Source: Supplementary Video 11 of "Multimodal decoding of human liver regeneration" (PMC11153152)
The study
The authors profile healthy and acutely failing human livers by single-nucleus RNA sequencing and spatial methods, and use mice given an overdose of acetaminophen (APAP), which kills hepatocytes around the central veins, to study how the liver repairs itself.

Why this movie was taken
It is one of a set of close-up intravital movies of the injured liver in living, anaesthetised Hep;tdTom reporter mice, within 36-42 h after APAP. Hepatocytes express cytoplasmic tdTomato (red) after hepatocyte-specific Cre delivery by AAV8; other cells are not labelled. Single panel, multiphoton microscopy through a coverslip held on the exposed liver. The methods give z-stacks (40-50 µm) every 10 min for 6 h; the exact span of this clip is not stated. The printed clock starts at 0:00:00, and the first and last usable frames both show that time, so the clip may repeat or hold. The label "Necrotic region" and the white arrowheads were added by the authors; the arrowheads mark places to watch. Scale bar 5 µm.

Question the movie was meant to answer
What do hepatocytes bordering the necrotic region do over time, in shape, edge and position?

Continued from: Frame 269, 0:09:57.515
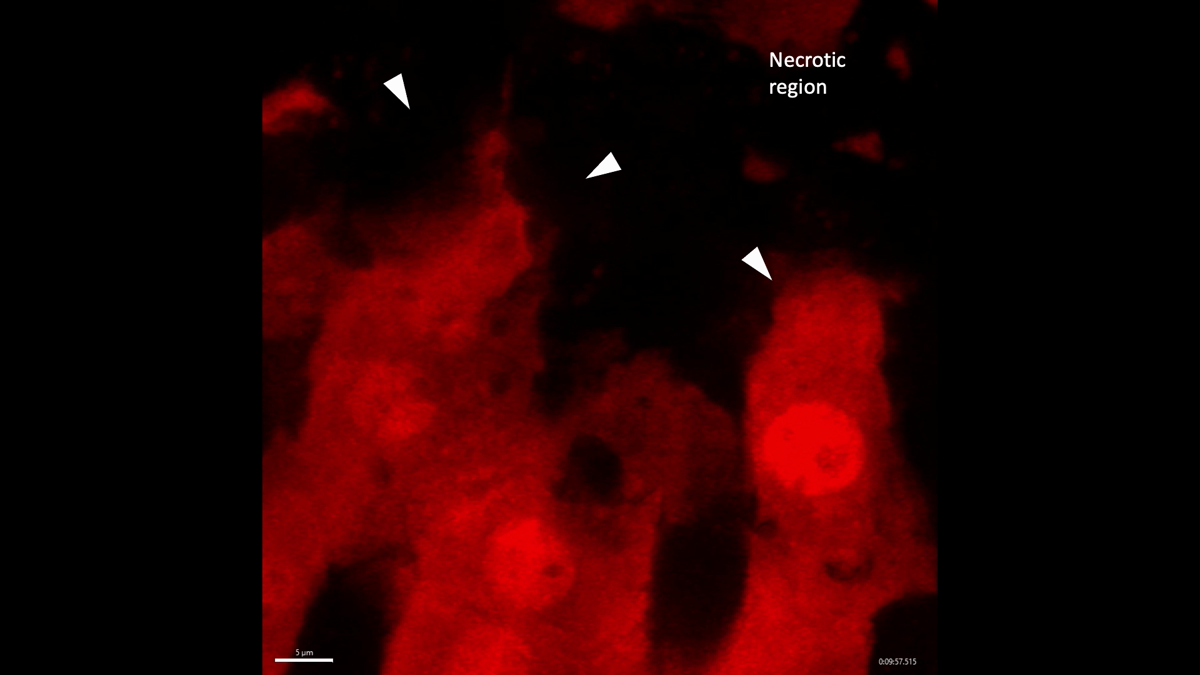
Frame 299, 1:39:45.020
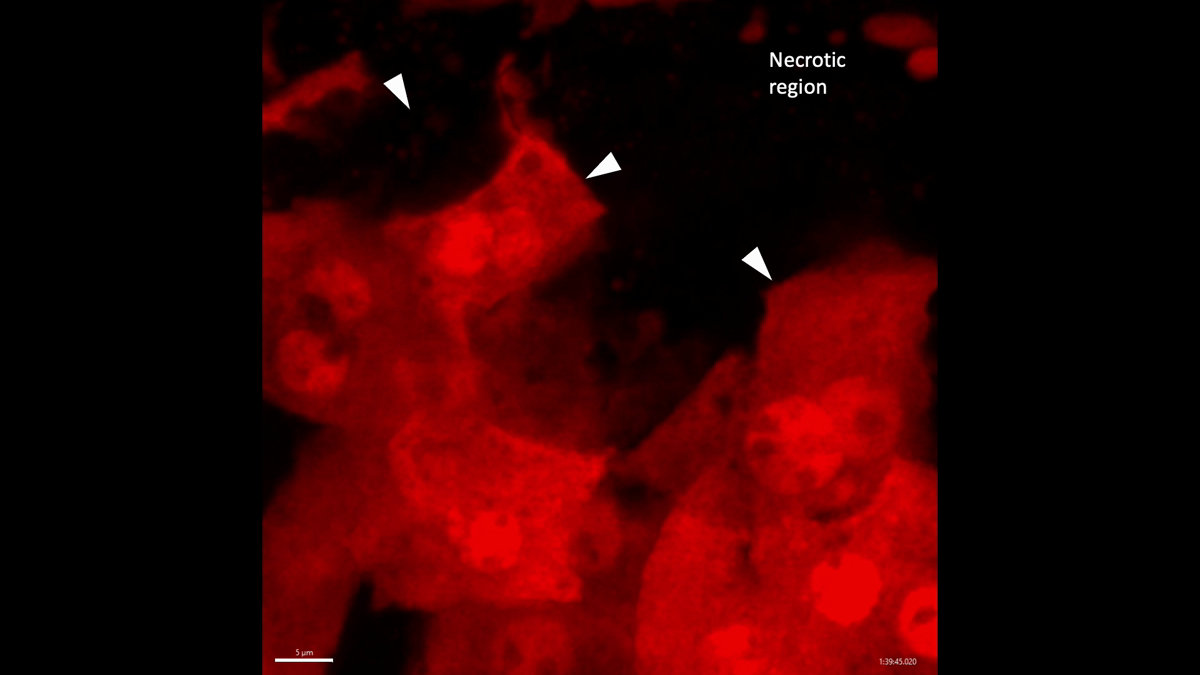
This replay strengthens the case that the tapered hepatocyte is carried along rather than crawling ahead on its own. From about 0:50 to 1:40 its front corner and paired nuclei move by roughly 2 µm, the adjoining hepatocyte's nuclei move similarly, and even a labelled fragment across the gap shifts the same way. A shared tissue shift explains that better than protrusion, although contracting neighbours could also pull on the region. Cells in the rows behind make the same small jump toward the gap at about 1:00–1:10, which points to movement of the whole organ.

The blunt-fronted hepatocyte's body shifts with the rest, by a little over 1 µm, while its near corner lags slightly. Its front fans out mainly by 0:50, with a dim fringe ahead of the jagged edge. By 1:40 a smoother dome lies closer to that fringe, but the edge has moved no farther forward than the cell's nucleus. The dim fringe is probably a thin lamella or out-of-focus cytoplasm at another depth; the newly overlapping nuclei show that depth is changing.

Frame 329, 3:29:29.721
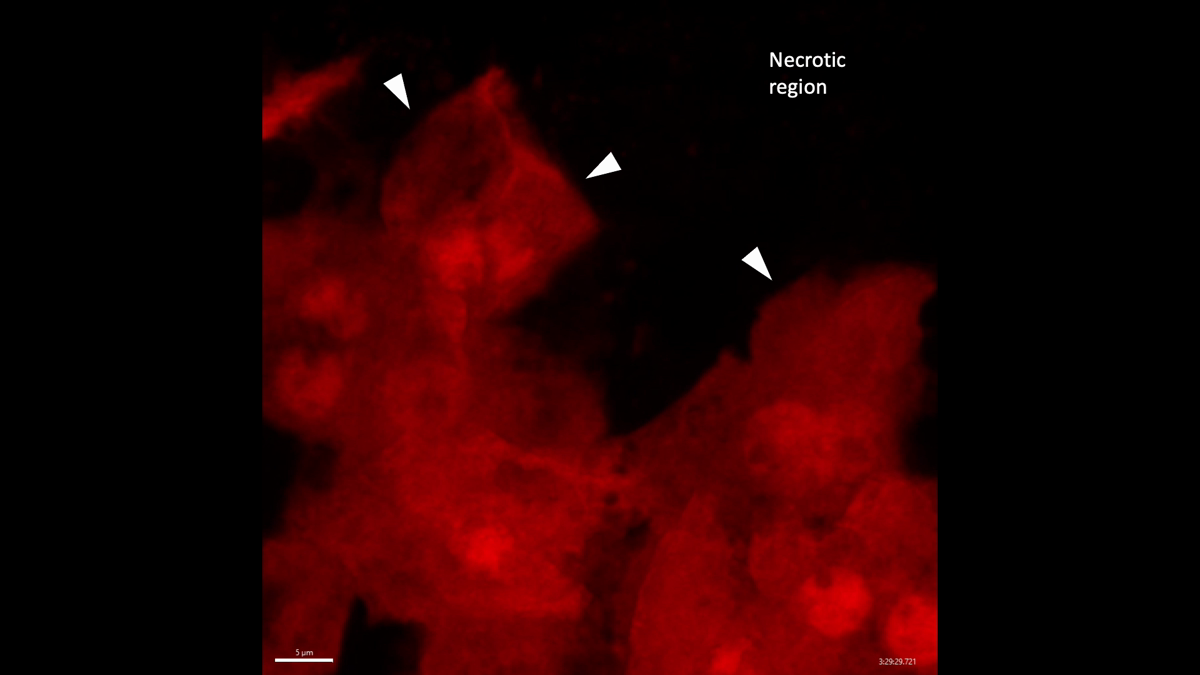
The tapered hepatocyte fills its flank in one step and then extends it steadily, without a separate pause for reworking. The bay is filled by 2:00, and from then to 3:30 the edge creeps outward by about 2 µm per hour, so the bow that is easy to see by 3:00–3:30 has been building throughout. From 2:30 the lobe dims, but so does the cell body, by nearly the same fraction; only a patch next to the body loses more, falling from about 80% to 60% of the body's signal. Bleaching explains most of the change, and local thinning or a slightly different level in that patch may explain the rest.

The spike's tip shifts by about 1 µm along with the nuclei, so it does not advance relative to the tissue, consistent with an adhesion point. Behind the nuclei, the trailing strand rounds into a small knob by 3:20, perhaps a rear attachment gathering, although depth could alter its shape.

The blunt-fronted hepatocyte slips back by about that same distance, so it shows no clear retraction.

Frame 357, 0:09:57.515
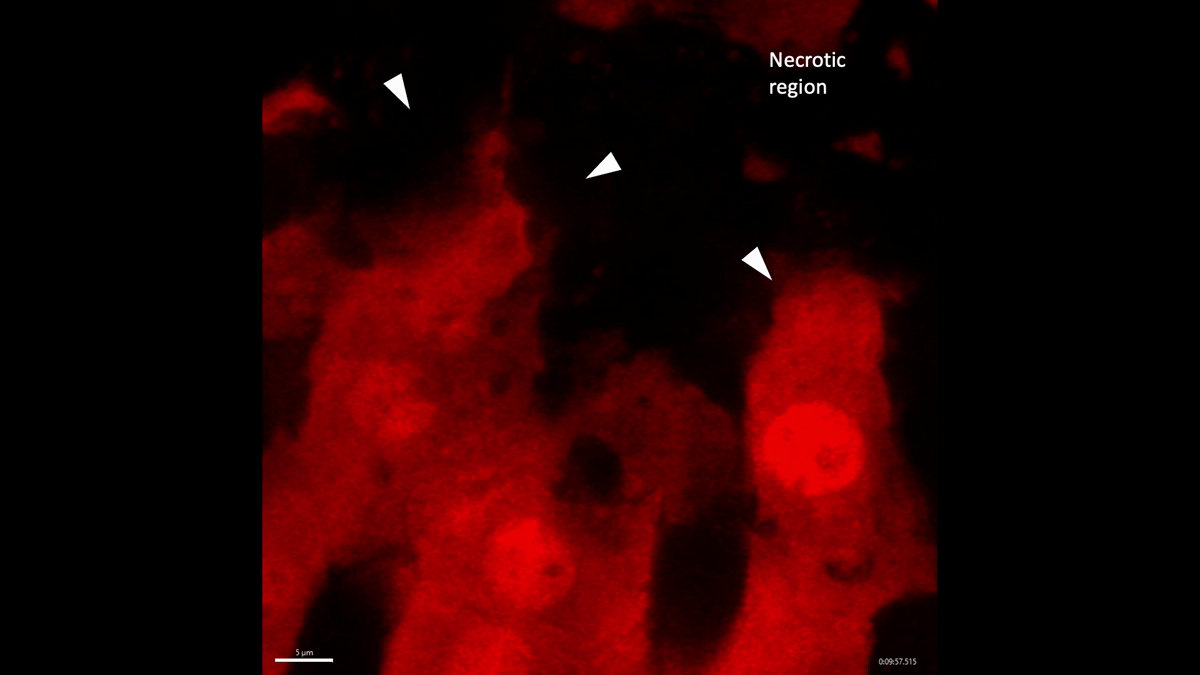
The tapered hepatocyte gains a last 1 µm at its lobe between about 3:30 and 4:00, then holds to 4:40 with its paired nuclei nearly fixed, so this pass supports anchorage after spreading. The blunt-fronted hepatocyte still only smooths its dome.

The labelled strand beside the lobe is still changing. Its tip extends a few micrometres along the necrotic border from about 3:40 to 4:40, and cytoplasm on its flank forms a bright mesh around dark, rounded spaces, strong at 3:50–4:00, weaker at 4:10, strong again at 4:30 and weaker at 4:40. It is probably part of another hepatocyte extending from outside the field, and the coming and going could be a ruffling edge that folds and flattens, or cytoplasm around unlabelled cells seen at a slightly shifting depth.

After the clock restarts, labelled fragments reappear in the necrotic gap. Their absence late in the clip could mean phagocytes cleared them, but the altered plane and dimming tdTomato make that uncertain. The restored narrow shapes are replay, not retraction.

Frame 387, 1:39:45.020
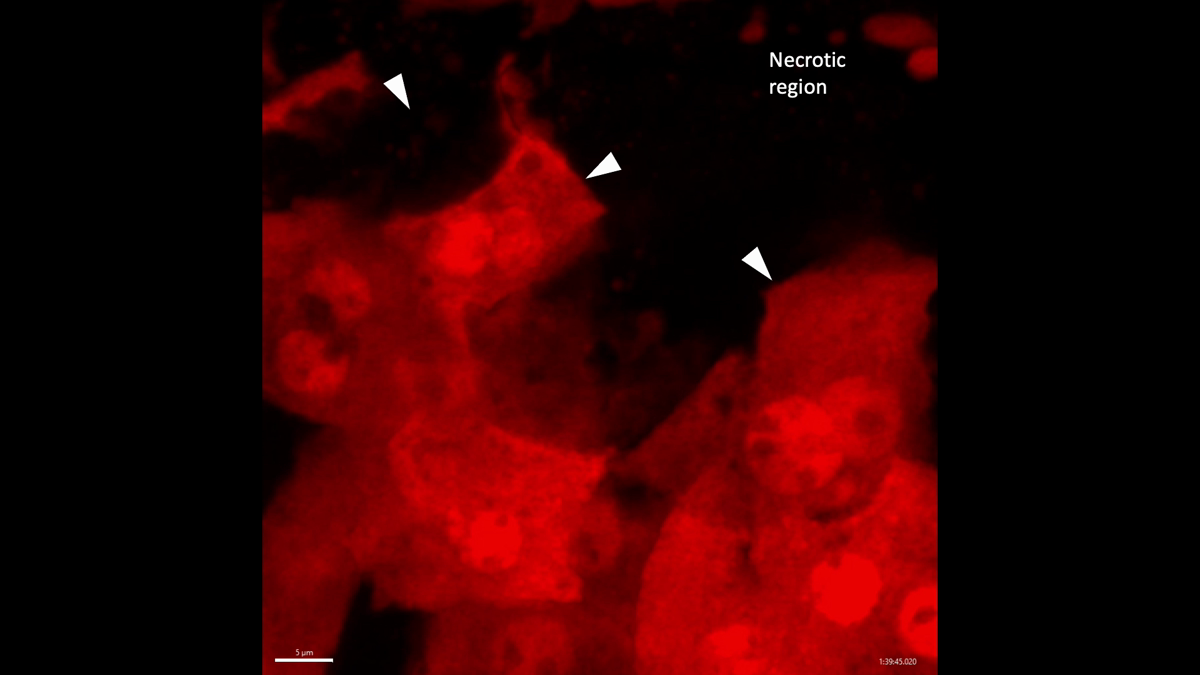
This replay adds no new advance, but it shows what lies behind the spreading fronts. The blunt-fronted hepatocyte appears to stay joined to a brighter hepatocyte at its rear. That neighbour's sharp margin is visible by 0:50, and the two cells still abut at 1:40, while the blunt cell's front has broadened and its nucleus has moved little. The front can therefore spread without the cell detaching from its plate. From 1:20 to 1:40 an unlabelled crescent, about 4 µm long, persists near their boundary. It could be a bile canaliculus, a vacuole or a residual gap, and no marker here tells them apart.

The strand behind the tapered hepatocyte needs a correction. At 1:20 a thin line curves from this cell's rear around a neighbouring nucleus, and by 1:40 a strand stands in about the same place, so it may be the neighbour's margin rather than a stretched attachment. The changing depth keeps both readings open.

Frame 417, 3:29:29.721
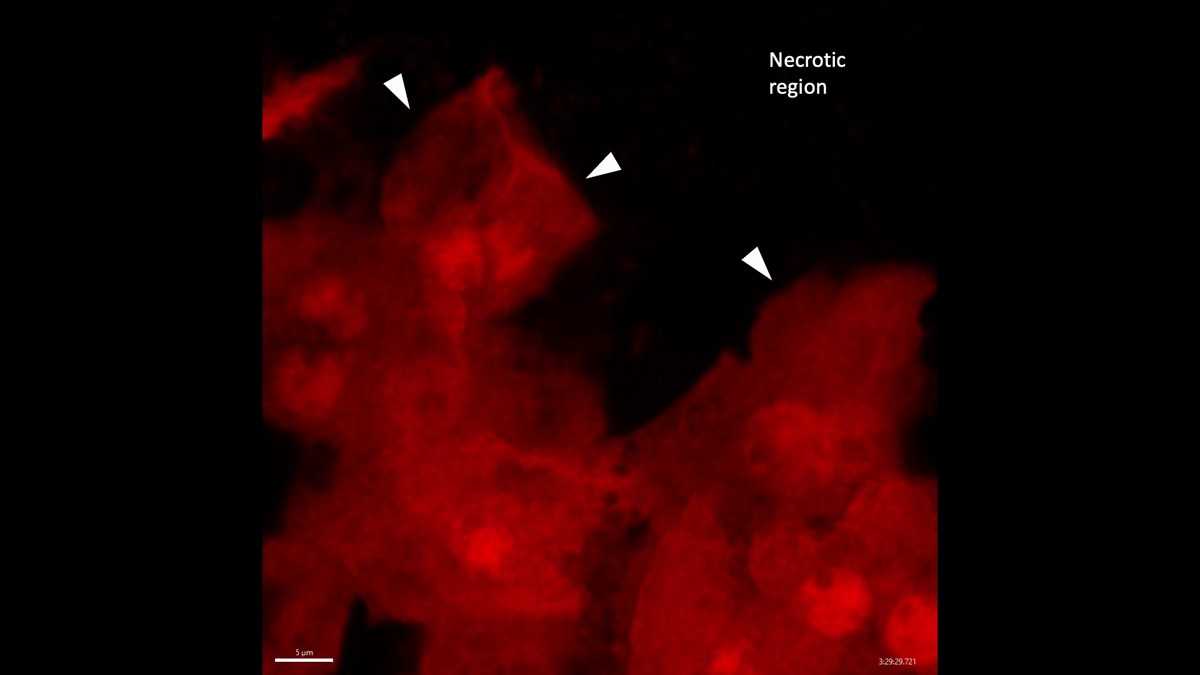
The tapered hepatocyte repeats its flank spreading here, so no new advance occurs, but the pace is worth noting. It fills roughly 4 µm of the bay within a single ten-minute step, between about 1:50 and 2:00, then bows outward only about 3 µm over the next 90 minutes, slowing more than tenfold. Depth change may inflate the first step, although nuclei in this and neighbouring cells stay steady through it. Cultured motile cells can extend a lamella that far within minutes, so the first step suits a fast protrusion, while the slow phase is probably limited by adhesion, membrane supply or ties to neighbours. Ten-minute sampling would miss quick cycles of extension and withdrawal.

Beyond the lobe's flank, dim cytoplasm appears between the border hepatocytes and the labelled strand, outlining a rounded dark space about 5 µm wide from about 2:40. An unlabelled immune or endothelial cell might occupy it, but a fluid gap or shifting focus fits equally well. The blunt-fronted hepatocyte still makes no clear advance.

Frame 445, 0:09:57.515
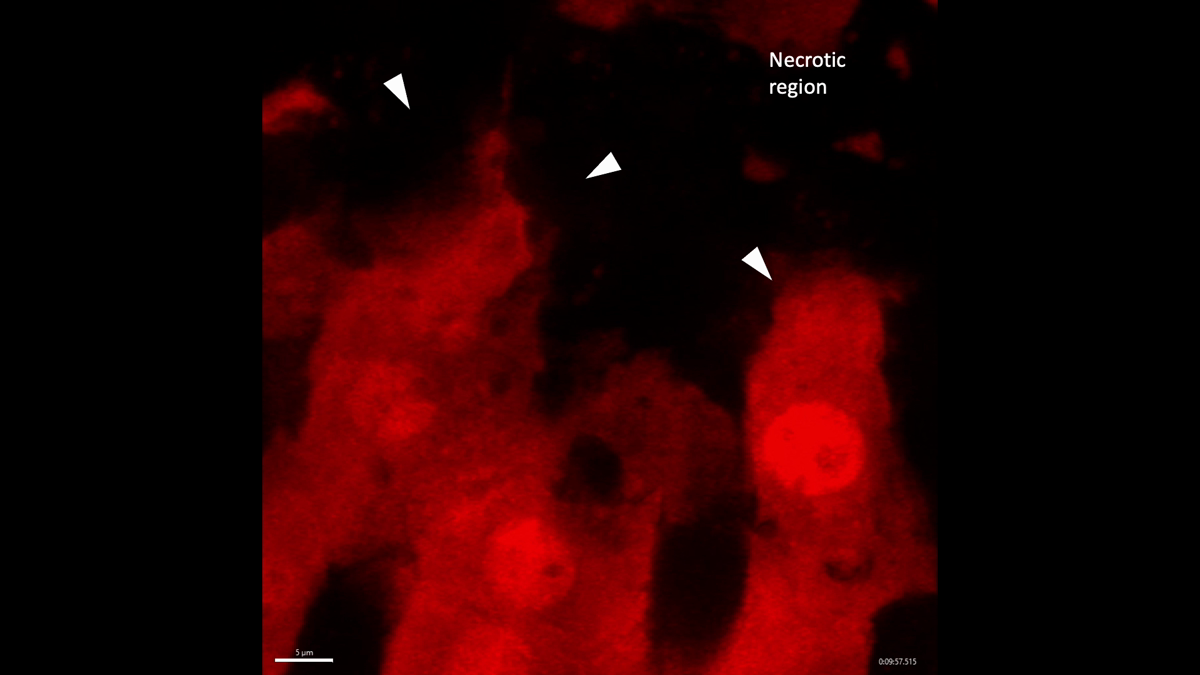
The tapered hepatocyte adds a last 1 µm to its lobe between about 3:30 and 4:00, then holds to 4:40 with its paired nuclei in place, so this pass adds only support for anchorage after spreading.

The blunt-fronted hepatocyte still gains no ground, but its nuclei merit a second look. By 4:40 the pale nuclear zone looks like one oval about 11 µm wide with a dark, probable nucleolus toward each end. My binucleate reading is therefore less secure: two overlapping nuclei, or one large polyploid nucleus, would both fit, and both are common in hepatocytes. Persistent nucleoli argue against mitosis during this stretch, so the cell is reshaping without visibly dividing.

Its nucleus stands out strongly after the clock restarts but barely at 4:40, while the rear neighbour's nucleus still does. Uniform bleaching alone would not produce that difference; a slice grazing the nucleus probably contributes. The narrow shapes after the restart are replay.

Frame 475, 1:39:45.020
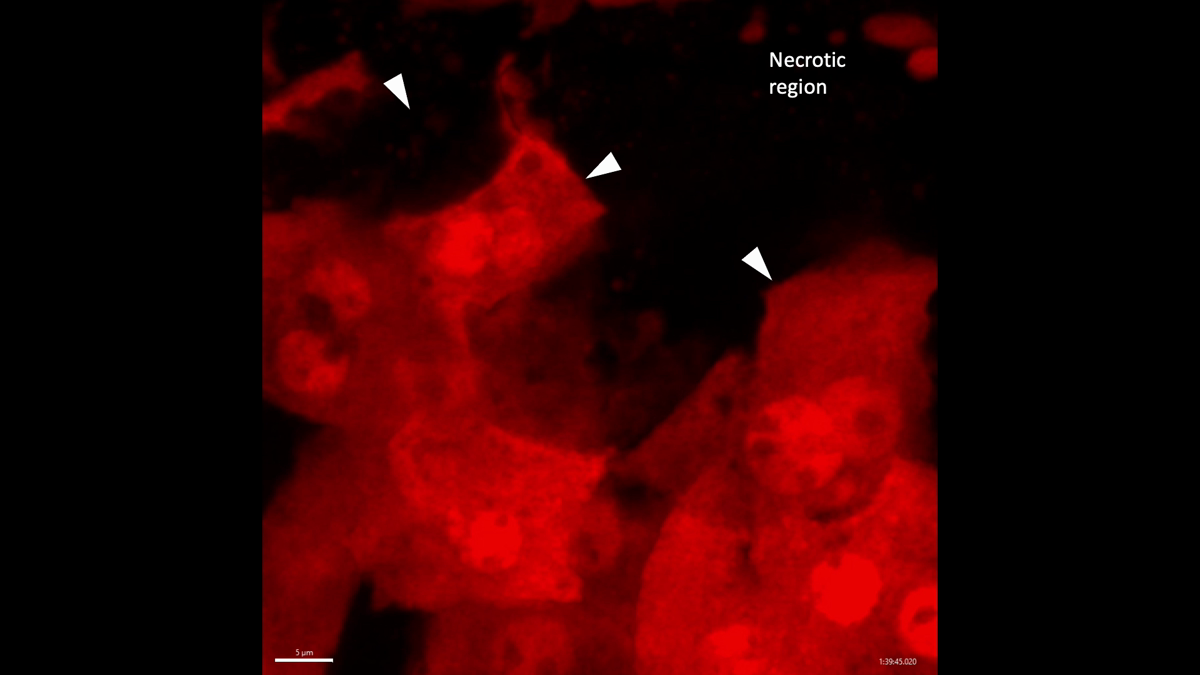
The border hepatocytes make no new advance here; this is the same early reshaping replayed, so it adds no independent evidence of migration. It does suggest that angular shape is not confined to cells facing the dead tissue. A brighter hepatocyte one row behind changes from a rounded outline to one with a concave edge and a pointed corner between 1:00 and 1:20, and the corner stays nearly still to 1:40. That shape would fit an edge held under tension between attachments to neighbours, but it appears during the depth change, so the cell may have had it all along.

Inside the blunt-fronted hepatocyte, a bright body about 2 µm across persists beside the nucleus from 1:20 to 1:40, next to the unlabelled crescent. Since tdTomato is also bright in nuclei here, this could be a micronucleus or a nuclear lobe, but an engulfed hepatocyte fragment is possible too. A DNA stain would be needed to tell.

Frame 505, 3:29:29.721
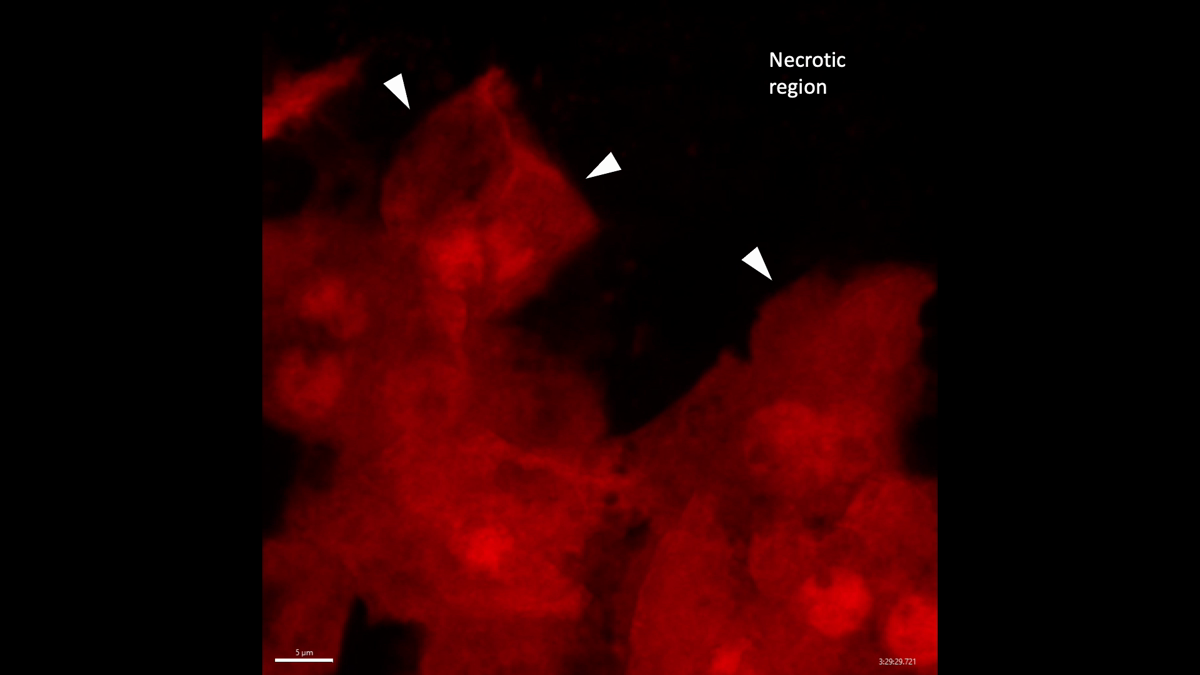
The border hepatocytes replay their flank spreading here, so the tapered cell's new lobe gains no independent support. The second-row hepatocyte offers something new: its contact with the neighbour beneath the blunt-fronted cell changes. At 1:40 its pointed corner sits beside an unlabelled gap about 3 µm wide. By 2:10 to 2:20 the corner has frayed into short, finger-like extensions across much of that gap, and by 3:30 small dark spots, each about 1 µm, line this boundary.

The cells may be tightening or rebuilding a contact, with the spots as remaining spaces, vesicles or cut bile canaliculi. That would keep the layer behind the front coherent as its edge cells spread, although a depth shift could expose the same arrangement. The corner I called nearly still is therefore steady only until 1:40. At 3:30 a smooth concave edge joins the hepatocytes between the two fronts, which fits tension across connected cells but does not prove it.

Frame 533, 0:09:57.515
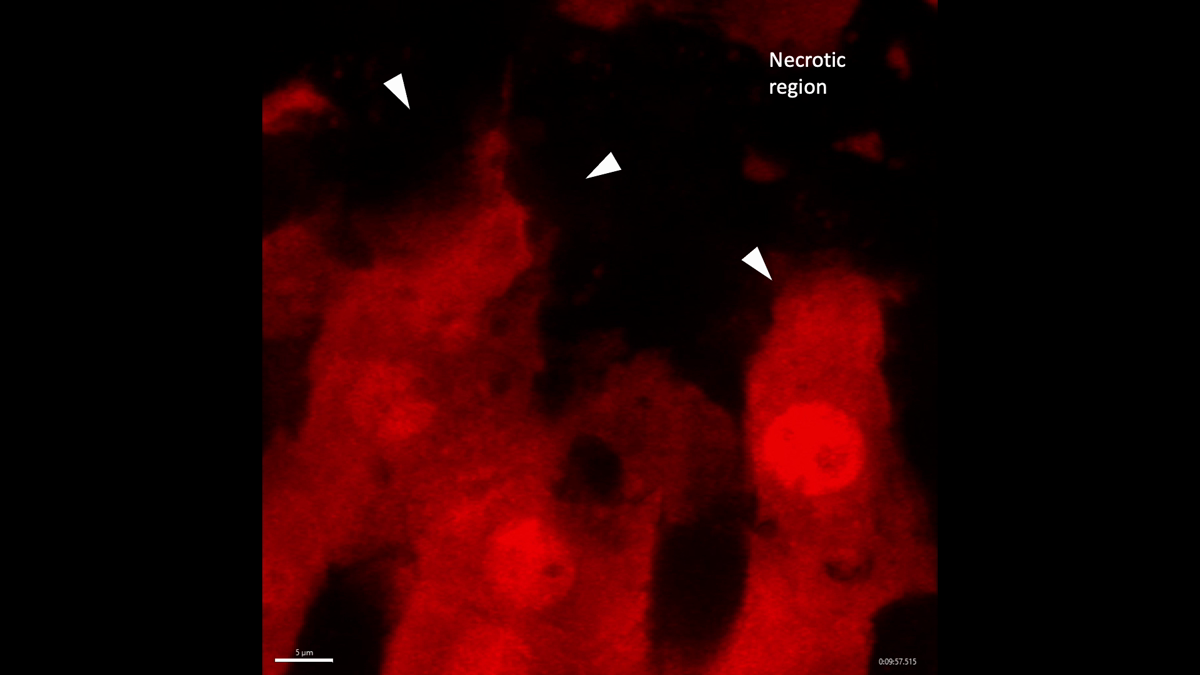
The tapered hepatocyte adds a last 1 µm to its lobe by about 4:00 and then holds to 4:40 with its paired nuclei in place, and the blunt-fronted hepatocyte only smooths its dome, so this pass adds no new advance.

The contacts behind the front keep changing. The small dark spots between the second-row hepatocyte and its neighbour are largely gone by 4:00, and this boundary becomes hard to trace. Farther back, the unlabelled crescent behind the blunt-fronted cell fades, while a narrow slit, about 2 µm long, becomes clear by 4:20 at another junction and fades by 4:40. Small spaces at contacts may be closing and opening as hepatocytes adjust their attachments; some could be bile canaliculi, which do change calibre in healthy liver. Yet nuclear detail changes too, and tdTomato dims, so shifting depth or lost contrast fits equally well. My suggestion of a rebuilt contact therefore remains unproven.

The narrow shapes and open channel after the restart are replay, not retraction.

